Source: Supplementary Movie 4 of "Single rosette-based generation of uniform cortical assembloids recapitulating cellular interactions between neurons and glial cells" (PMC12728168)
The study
The authors build human cortical assembloids from pluripotent stem cells (H9 embryonic stem cells or one of three iPSC lines; the line filmed is not stated). Single rosettes are dissected from early forebrain organoids, coated with a thin Matrigel layer holding neurons engineered to express reelin, then microinjected with astrocytes and microglia and cultured to about day 80.

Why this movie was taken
It is part of the functional tests, the calcium recording at single-cell level; another movie covers the bulk area. Live assembloids were loaded with Fluo-4-AM (green, brighter when intracellular calcium rises) and filmed by confocal microscopy without external stimulation. The dye is not specific to one cell type, though the authors describe the cells as neurons. One panel; the left part of the frame is black and not explained. Methods give 1 s intervals for 2 min, but the file has 44 frames and no clock, so its timing is unsure. Scale bar 100 µm.

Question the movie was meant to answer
Does calcium change in individual cells of an unstimulated assembloid, and if so, how do the changes in different cells relate in time?

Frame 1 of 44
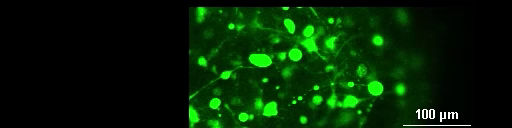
This assembloid is a small piece of human cortex-like tissue, in which neurons from a dissected rosette share space with reelin-expressing neurons, astrocytes and microglia. Neurons hold resting calcium near 100 nM by pumping it out or into the ER. When they fire, voltage-gated channels and glutamate receptors admit calcium, so Fluo-4 in the soma typically brightens within a second and dims over seconds. Astrocytes usually give slower rises from internal stores. With no stimulus applied, the recording asks whether cells generate such transients themselves, and whether they rise together, as synaptically coupled cells would, or independently.

At this moment the cells differ widely in Fluo-4 signal, but one frame cannot separate high calcium from heavy dye loading. Several have neuron-like form: a small spindle-shaped soma extends thin processes from opposite ends, and others taper into neurites. A beaded fibre leads to a large round body; its swellings could be axonal varicosities or early degeneration. The smooth, round or oval bodies, roughly 20–35 µm long and without clear processes, are probably calcium-overloaded or injured cells, though strongly loaded healthy somata are possible. Their signal looks saturated, which would hide further rises, so the dimmer somata will be more informative.

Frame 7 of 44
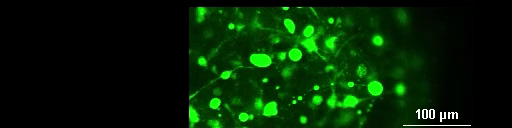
The assembloid's cells stay near their starting calcium levels, with no clear transient in any soma and no shared rise. The dimmer cell bodies, which have room to brighten, hold steady, as do the processes of the spindle-shaped cell; its soma is too bright to report a further rise. Six frame steps are too few to call the tissue silent: immature cortical networks often pause for many seconds between bursts, and brief events could fall between frames.

The one clear change is in shape. The large oval cell draws in along its length, by roughly 2 µm, and its ends become blunter while nearby cells keep their outlines. This is probably slow rounding as cortical tension pulls in the cell surface, which fits an injured cell but could also be normal movement or a slight tilt through the focal plane. Its saturated Fluo-4 signal cannot show whether calcium changed too. In the speckled cell, the bright puncta shift subtly, perhaps dye-filled organelles moving rather than cytosolic calcium signals.

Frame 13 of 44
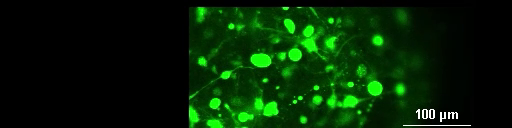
A local group of cells now raises its calcium without any stimulus, the first clear activity in this recording. After four quiet frames, Fluo-4 jumps between frames 11 and 12 in a soma at the tissue edge, a small tapering process, a blurred soma beside the large angular cell, and a haze centred on a round cell between them. The signal stays high one frame later, and faint neurites are visible too. Most other cells do not respond, nor does the process of the spindle-shaped neuron (its soma is saturated), which argues against a focus or illumination change.

Onset within one frame step across about 70 µm fits shared synaptic drive, with firing opening voltage-gated calcium channels in somata and neurites. Gap-junction coupling is possible, some parts may belong to one cell, and a transmitter or ATP released by the round cell could also excite its surroundings this fast; a slow astrocyte wave fits less well. The round cell's saturated area widens, so it may be responsive rather than injured, unless an active cell lies against it. The large oval cell continues rounding slowly, apparently independently.

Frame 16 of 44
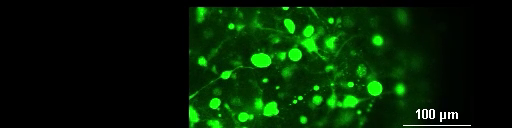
The active group is now clearing the calcium it took in. Fluo-4 falls progressively over three frame steps in the edge soma, the tapering process, the blurred soma beside the angular cell and the haze around them, after a rise that took only one step. None is yet back at its starting level: the edge soma still keeps about 70% of its measurable rise, though saturation clipped its peak, and the tapering process about half.

A fast rise with a slower fall is what a brief burst of firing would leave: channels close quickly, then membrane pumps, sodium-calcium exchange and ER uptake remove calcium, with the dye's own buffering slowing the decline. Falling together suggests that a shared drive ended, though some of these parts may still belong to one cell. Bleaching would have dimmed the non-responding cells too.

In frame 16 a separate, weaker rise begins about 90 µm away, in the fine processes between the large oval cell and the round cell next to it. It is a second site becoming active while the first is still recovering.

The first group's round cell keeps its saturated outline while the small lobe beside it dims and separates again, so the earlier widening more likely came from an active neighbour or process. The round cell's own response remains unknown.

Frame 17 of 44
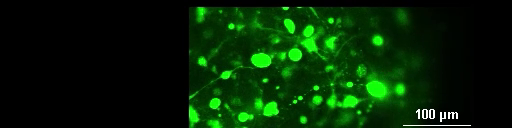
The large round cell at the end of the beaded fibre abruptly swells or is distorted. In one frame step its smooth disc, about 21 µm across, becomes an oval of roughly 30 by 22 µm, pointed toward the fibre, with a diffuse Fluo-4 glow that is strongest on the side away from the fibre. A calcium rise could do part of this by saturating blurred, out-of-focus parts of the cell. But the fibre's nearest large bead also moves about 1.4 µm away from the cell, with less movement farther along, so there is probably some real movement too.

Sudden swelling or membrane failure, with dye leaking into calcium-rich medium, would fit an already overloaded cell, though leakage is not shown. A strong calcium surge with contraction is the main alternative. The edge soma and angular cell do not brighten, so this is not a repeat of the earlier shared transient.

The weak activity beside the large oval cell, about 150 µm away, also strengthens: a patch at the oval cell's edge and a small soma nearby now brighten. Because that rise began one frame before the round cell changed, the round cell cannot have started it.

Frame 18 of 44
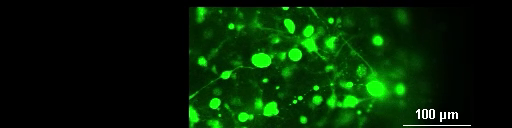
A neuron at the swollen round body now shows calcium activity along its neurite. A thin process about 75 µm long, unseen one frame earlier, brightens with Fluo-4 from end to end and widens into a glowing cone at the body, like a dendrite tapering from a soma. Dye or calcium would probably take many seconds to diffuse that far inside a neurite, so firing probably opened voltage-gated calcium channels along its length, if frames are about 1 s apart.

The active neuron may be the body itself or a cell overlapping it. The glow, however, also reaches much farther than one step ago: 40–60 µm from the body it rises several-fold while the saturated area shrinks slightly. Such outward spread fits substances escaping the body, including dye, or activity recruited in surrounding fibres, as well as a firing neuron, so membrane failure stays open.

A blurred soma-like patch beside the nearest large bead also brightens, one step after the glow began. That could be synaptic recruitment, a response to something released by the body, or another part of the same neuron. The small soma near the oval cell rises slightly more; most other cells stay flat, so activity is confined to these two places.

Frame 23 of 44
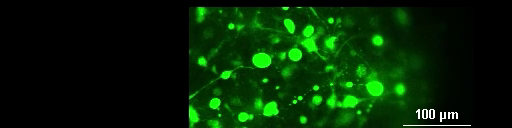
The neuron at the round body is clearing the calcium in its neurite. Over five frame steps the long process falls to about 40% of its peak rise and is barely visible, as expected after a brief burst. The cone at its base keeps about two-thirds of its rise, which fits a thicker compartment with less membrane, and so fewer pumps and exchangers, per unit volume. The patch beside the large bead decays over the same steps, consistent with the end of a shared drive or with belonging to the same cell.

The glow around the body behaves differently. It fades close to the body but keeps rising 60–70 µm away, so it spreads outward instead of simply dimming in place, as blur from one recovering soma should. Dye escaping through a membrane breach would do this, and slower activity in surrounding fibres is the main alternative. The saturated body shrinks gradually to about 25 by 21 µm and keeps its point toward the fibre. It stays saturated, which rules out wholesale emptying but would hide a partial loss of dye.

The weak activity beside the large oval cell has also ended, and the first group is back at baseline. No other cell joins, and the oval cell keeps rounding slowly.

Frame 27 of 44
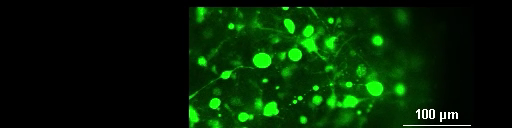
The assembloid is quiet again, with no new calcium transient in any cell over these four frame steps, but recovery at the round body is incomplete. The long neurite keeps about a quarter of its rise and the cone about half. The remaining slow decline could come from pumps and exchangers working on a residual load, with mitochondria or ER releasing calcium they took up during the burst. The glow around the body is also still clearly above its level before the event, so resting dye alone does not explain it; dye outside the cell is possible.

The round body stays saturated at about 24 by 20 µm and keeps its point toward the fibre, so it has neither emptied nor regained its original disc shape. That supports a lasting, modest shape change, while a partial leak cannot be judged behind the saturation. The fibre's nearer beads creep slightly farther from the body, by less than half a micrometre, so the fibre may be under tension. The first group of active cells stays at baseline, so the second event has not visibly re-engaged it. The pause is too short to tell whether either group fires repeatedly.

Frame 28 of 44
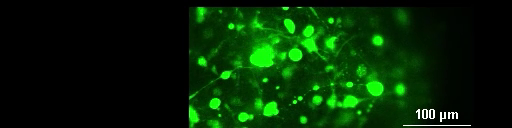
Another local calcium event begins, now around the large oval cell that had been rounding slowly. In one frame step its saturated area grows from about 26 by 22 µm to 35 by 30 µm, and a diffuse Fluo-4 glow surrounds it, strongest on one side. About 50 µm away, a soma and its long process brighten, as do some faint neurites, so neurons here probably fired and opened their calcium channels. The small soma close to the oval cell, active ten frames ago, rises again, so at least this cell responds twice. The spindle-shaped neuron's saturated soma shows no widening, and the first group does not rejoin.

Glow from an active cell lying over the oval one could explain much of the enlargement. However, the spindle neuron's process bends about 2 µm away while its soma stays put, so some real swelling or contraction is likely, as at the round body in frame 17.

In the same step, one swelling on the beaded fibre, about 90 µm from the oval cell, gives off a small puff of signal on one side, and the fibre's beads between it and the round body jump up to 1 µm toward that body. This looks like sudden failure of the swelling, with tension released along the fibre, though a local calcium surge could also make the puff.

Each of the three large events has centred on a saturated body. These may be active neurons, or stressed cells releasing glutamate, ATP or potassium that excites neighbours; both are guesses.

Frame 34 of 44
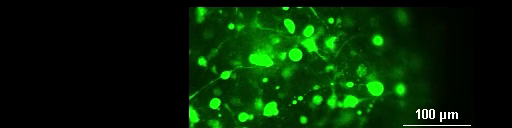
The third large group peaks one step after onset and then clears its calcium. The soma above the oval cell reaches only about two-thirds of its rise in frame 28 and the small cell beside it about one-third, so these cells lag the oval cell's glow by up to a frame step. That order fits excitation spreading outward from around the oval cell. By frame 34 the soma has lost about 90% of its rise, whereas the glow beside the oval cell keeps about two-thirds. Calcium lingering in a thick or strongly loaded, out-of-focus soma could explain the slow glow, as could dye released into the tissue.

As the glow retreats, the oval cell is left about 35 by 18 µm, longer and thinner than its 26 by 22 µm before the event, with a projected area only slightly larger while haze still blurs its edge. This favours distortion over lasting swelling. It remains saturated, which argues against complete emptying but cannot exclude partial rupture or establish its health.

The fibre swelling that puffed in frame 28 loses its saturated signal and shrinks to roughly half its area before the puff, while neighbouring beads keep theirs. This looks most like rupture with dye loss; a focus shift or falling calcium is less likely given the abrupt puff and recoil. In injured mouse axons, calcium-rich swellings rupture and release their contents (PMC7508847), so this fibre may be degenerating.

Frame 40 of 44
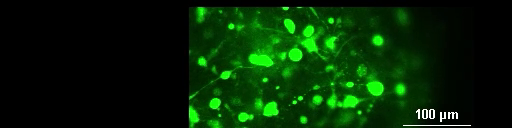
The soma above the oval cell finishes clearing its calcium, but the rest of the third large group does not, and no new transient starts in any cell. The soma is back at its level before the event, while its long process keeps about a third of its rise and the haze beside the oval cell about half. The small soma close to the oval cell also stays raised. This long tail fits pumps and exchangers working on a remaining load, with mitochondria or ER possibly releasing stored calcium. Non-responding cells keep their signal, so bleaching explains little of the decline. The faint outer part of the glow, beyond about 50 µm, hardly falls while the inner part does, which would also suit dye that has left a cell.

As the haze thins, the oval body shows a notch along its upper edge from about frame 37, marking off a rounded lobe at one end. The apparent length of the body may therefore include a bleb or an abutting cell. The lobe persists while its neighbours dim, which favours lasting deformation, but saturation could hide a fall in calcium. The collapsed fibre swelling stays small and dim instead of refilling, which favours lasting dye loss.

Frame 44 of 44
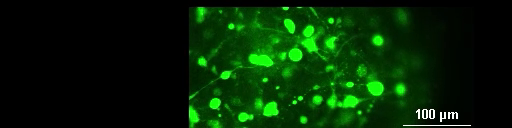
The assembloid ends the recording quiet: no cell starts a new calcium transient over these four frame steps. Recovery is uneven. The soma above the oval cell and the small cell beside it are at baseline, but the haze near the oval body still keeps about 40% of its peak rise and the long process is slightly raised, so resting dye is not the whole explanation. Calcium may remain high there, or dye may lie outside the cells. The oval body keeps its notch, lobe and saturated signal, which supports a lasting deformation or an abutting cell but says nothing about its calcium.

Across the movie, unstimulated cells did change their calcium, in large local events beginning around frames 12, 17 and 28 and a weaker one at frame 16. Parts of each event rose together or within one or two frame steps, then fell over several. The first two large groups did not rejoin later events, but one small soma near the oval cell was active in the frame 16 event and again at frame 28; many cells never visibly responded. This fits small, locally coupled groups without network-wide synchrony in this plane. Synaptic coupling remains an inference: no blocker was used, some parts may share a cell, and the distorted bodies and the collapsed fibre swelling make excitation by injured cells a real alternative.

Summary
Neurons in this assembloid keep resting calcium low. Firing probably opens voltage-gated channels and glutamate receptors; pumps, exchangers and the ER then remove the calcium that enters. Fluo-4 reports both phases, but not in saturated bodies.

The tissue was quiet until frame 11. By frame 12, an edge soma, a process and a soma beside the angular cell rose together around a round cell, and were back near baseline by about frame 22. At frame 16 a weak event began beside the large oval cell and ended by frame 23. At frame 17 a second large event began at the round body of the beaded fibre; a 75 µm neurite lit up by frame 18 and had mostly faded by frame 23. Its glow spread outward as it faded. At frame 28 a third large event began around the oval cell, with a soma and its long process about 50 µm away; the soma recovered within about ten frames, but the haze was still about 40% of its peak rise above baseline at frame 44. Also at frame 28, a swelling on the beaded fibre puffed, then shrank and dimmed for good. If frames are 1 s apart, onsets fall near 11, 15, 16 and 27 s.

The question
Yes, calcium changes in individual unstimulated cells; the timing relationship is only partly answered. Abrupt rises appear at frames 12, 16–18 and 28–29, with decays over the following frames. Parts of each group rose within one or two frame steps of each other. Different groups were mostly active at different times, although the weak event overlapped the round body's event about 150 µm away. One small soma near the oval cell was active twice, and many cells stayed flat. This supports local coordination without field-wide synchrony in this plane. In other human cerebral organoids imaged at days 76–104, transients were also mostly asynchronous (PMC6739638). The movie does not establish synaptic coupling: some parts may share a cell, no blocker was used, saturation hides some responses (including in the spindle-shaped neuron's soma), and the frame interval is uncertain.

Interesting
1. All three large events centre on saturated bodies, and cells around the second and third respond up to a frame step after the central glow. Stressed or leaking cells may release glutamate, ATP or potassium that excites neighbours; in corneal keratocytes, wounding one cell raises calcium in its neighbours (PMC7029045). Active neurons lying over the bodies are the alternative. Confidence is low to moderate. Lower dye loading and light dose, a membrane-impermeant death dye, and receptor blockers would test this.

2. Some structures probably fail mechanically. The round body becomes pointed and its beads shift (frame 17); the oval cell rounds until frame 28, then is elongated with a notch and lobe. A fibre swelling puffs at frame 28 while beads jump back up to 1 µm, then loses about half its area and stays dim, which resembles the swellings that rupture in injured axons (PMC7508847). Confidence is fairly high for the swelling's collapse, moderate that it lost dye, and low for rupture of the large bodies. Laser damage is possible. Membrane labelling with z-stacks would help.

3. The slow part of the third event is its haze, not its cells: the soma 50 µm away recovers quickly, while the haze halves in about twelve frames, against five or six for the second event's glow. Heavy calcium load, mitochondrial release, an astrocyte contribution or dye outside cells could explain this. Confidence is moderate in the difference, low in the cause. Cell-type-specific GCaMP, which cannot be confused with leaked dye as easily, and mitochondrial sensors could separate these.

